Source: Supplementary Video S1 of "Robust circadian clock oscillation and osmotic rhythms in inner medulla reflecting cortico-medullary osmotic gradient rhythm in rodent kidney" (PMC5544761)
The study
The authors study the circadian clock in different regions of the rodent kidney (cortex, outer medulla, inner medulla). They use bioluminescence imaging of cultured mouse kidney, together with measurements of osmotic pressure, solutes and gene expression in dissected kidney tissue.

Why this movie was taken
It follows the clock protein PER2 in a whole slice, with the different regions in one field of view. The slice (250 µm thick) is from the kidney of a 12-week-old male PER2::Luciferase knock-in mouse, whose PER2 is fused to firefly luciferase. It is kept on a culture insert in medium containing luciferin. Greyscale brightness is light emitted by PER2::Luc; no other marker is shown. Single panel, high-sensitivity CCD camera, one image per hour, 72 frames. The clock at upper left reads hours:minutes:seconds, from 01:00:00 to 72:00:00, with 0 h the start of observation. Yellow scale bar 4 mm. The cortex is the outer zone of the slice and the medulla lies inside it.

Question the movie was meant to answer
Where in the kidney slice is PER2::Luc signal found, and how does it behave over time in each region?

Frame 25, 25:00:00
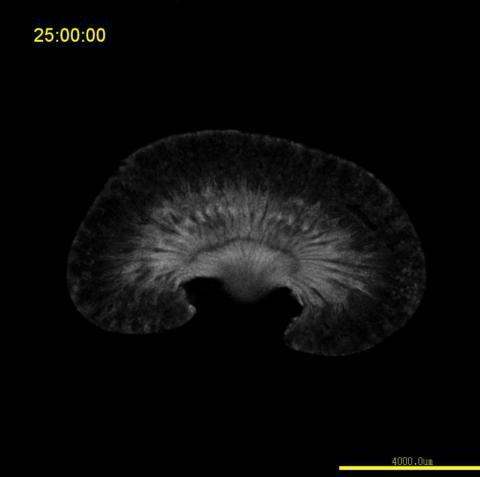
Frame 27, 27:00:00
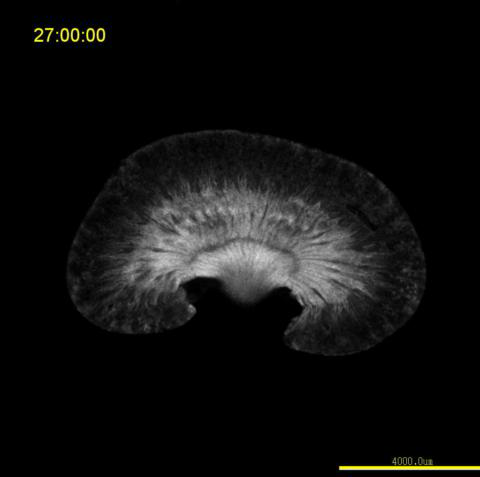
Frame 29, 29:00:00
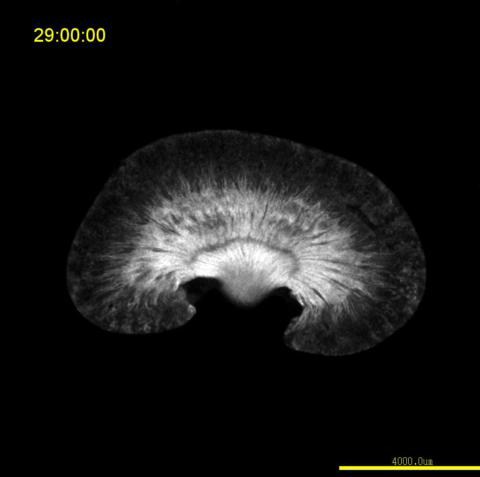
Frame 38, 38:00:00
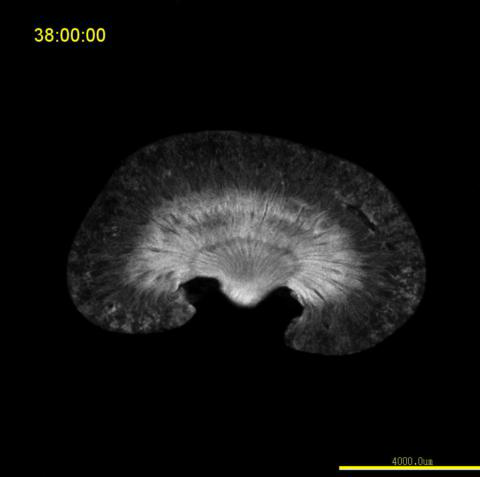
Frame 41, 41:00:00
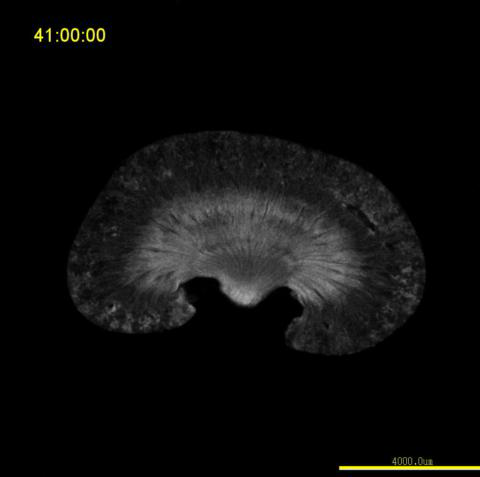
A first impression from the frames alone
A PER2::Luc phase gradient sweeps from the base of the inner medulla to the papilla's tip and recurs each cycle. Seen: the base brightens first while the papilla stays dark (25-29 h). The tip then stays brightest while the tissue above it dims (37-45 h). The base leads again at 49-53 h, and the rim stays bright as the base fades at 61-69 h. The core's brightness gradient therefore reverses repeatedly, which fixed differences in reporter content, luciferin or thickness cannot produce. Inference: the cells hold an ordered phase map along the corticopapillary axis. The map could be inherited from the in vivo osmotic, urea or oxygen gradient, created by washout of solutes after slicing, or maintained by local coupling. It resembles a wave but needs no travelling signal.

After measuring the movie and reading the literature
Kidney papilla's clock runs hours behind its base
In one cultured mouse kidney slice, the daily glow of a clock protein rose and fell first at the base of the inner medulla and about one and a half to four hours later at the tip of the papilla, at every turning point that could be timed.

This rests on one slice from one mouse. Whether the pattern recurs in other slices, and what causes it, could not be tested: the paper has no other movie.

In this slice the inner medulla does not rise and fall as one clock. Its base, just inside the junction with the outer medulla, leads; the papilla's tip follows. The first reader's description is right: the tip is darker than the base at 26 h (tip/base 0.40), brighter at 42 h (2.30), darker at 52 h (0.78) and brighter at 70 h (2.45).

Along the papillary axis, the first trough moves from 20.3 to 22.2 h, the first peak from 31.3 to 35.4 h, the second trough from 45.2 to 48.7 h and the second peak from 57.0 to 60.9 h. The tip is later in nine of nine landmarks and in 44 of 44 column comparisons. Over 3,324 pixels, timing follows depth below the junction in nine of nine maps, while distance from the free edge adds little; tissue away from any edge shows the same order. Log-slope timing, registration, exclusion of clipped frames and an added offset leave it standing.

Some measurements weaken the claim. Lines of about the same length in the outer medulla gave up to 2.0 h, so the early 1.6-1.9 h delay is not distinctive; the 4 h delays at the first peak and second trough are. At fixed coordinates the second peak gives only 2.0 h, because the tip moves. The last fall gives 1.5 h.

The interpretation is only partly supported. The delay was larger in the first full culture cycle than at the start, and the outer medulla changed from leading the base of the inner medulla to following it. This suggests reorganisation in culture, though growth was not sustained. Nothing shows a travelling signal or coupling. Washout of solutes is plausible but untested; in cartilage and disc, raised but not lowered osmolality resets the clock.

The source paper averages the inner medulla into one curve; its Fig. 1c contains the reversal without comment. Its gene data do not divide the inner medulla, and the supplement adds nothing. The nearest paper calls normal kidney slices spatiotemporally ordered, without direction or delay in the passages read; its figure could not be viewed. Phase waves are well known in brain clock slices. What may be new is the direction and size of the difference inside the inner medulla. Phase maps from several slices at fixed osmolality would decide.

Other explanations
1. Fixed reporter, luciferin, thickness or focus differences. FOR: the tip is blurred. AGAINST: fixed gain cannot shift extrema or log-slope times; the ratio reverses (0.40, 2.30, 0.78, 2.45). 0.03.
2. Saturation, decay trend or tissue motion as the whole cause. FOR: clipping at 28-36 h; tip moves up to about 5 px; peak 2 at fixed coordinates falls to 2.0 h. AGAINST: unclipped landmarks, registered stack, clipped-frame exclusion and offset test. 0.04; may change sizes by 1-2 h.
3. Free-edge effect (air, medium). FOR: the latest tissue is at a free edge; the left papilla edge is 0.2-0.7 h later than the axis at three of four extrema and slightly earlier at peak 2. AGAINST: within 4-8 px of the free edge, shallow pixels are still earlier than deep ones in 9 of 9 maps (1.5-3.6 h); interior pixels show it too; joint regression gives the edge little weight. 0.05.
4. Travelling signal or local coupling. FOR: smooth order. AGAINST: no test of propagation; staggered phases look the same. 0.15.
5. Phase map carried over from the animal. FOR: interior deep pixels 1.6 h later already at fall 0 and trough 1. AGAINST: similar-sized differences exist in outer-medulla control lines, and OM/IM order changed in culture. 0.25 as main cause.

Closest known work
Nearest: PMC6600447 (opened; Myung 2019). Same preparation, control kidney slices (n=3 animals), said to show 'robust spatiotemporal ordering', citing the source paper. The passages read give no base-to-tip direction or delay; I could not view its Fig. 3D,F, which may show it. Left as possibly new: the direction and size of the phase difference inside the IM.
PMC7772288 (opened): separate cultures of renal cortex and IM; reverse feeding delays IM by 4 h and not cortex. Kidney regions can hold different phases; no map inside the IM.
PMC10646113 (opened): hyperosmolarity, but not hypo-osmolarity, resets PER2::Luc in cartilage and disc. Different tissue; weakens a washout cause.
PMC3162606 (opened): recurring Per2::Luc phase waves in SCN slices. Same kind of behaviour, in brain.
PMC4961434 (opened at passages): heart slices imaged; no ordered gradient in the passages read.
PMC4759822 (abstract only): several phase-wave patterns in postnatal SCN.

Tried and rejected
Checks (missing module) and 22 (syntax error) failed and were redone as checks. Rejected as whole causes: fixed gain and decay (log-slopes, offset), tissue motion (registration), free-edge exposure (regression and matched edge and interior bands). Not supported: a steady base-to-tip period gradient; a simple cortex-to-papilla sweep (from peak 1 on, the IM base leads the outer medulla); a sustained growth of the delay (fall 2 is 1.5 h). Control lines in the outer medulla gave -0.6 to 2.0 h, which removes weight from the 1.6-1.9 h delay at trough 1. Ten searches found no report of the gradient; they match only titles and abstracts.

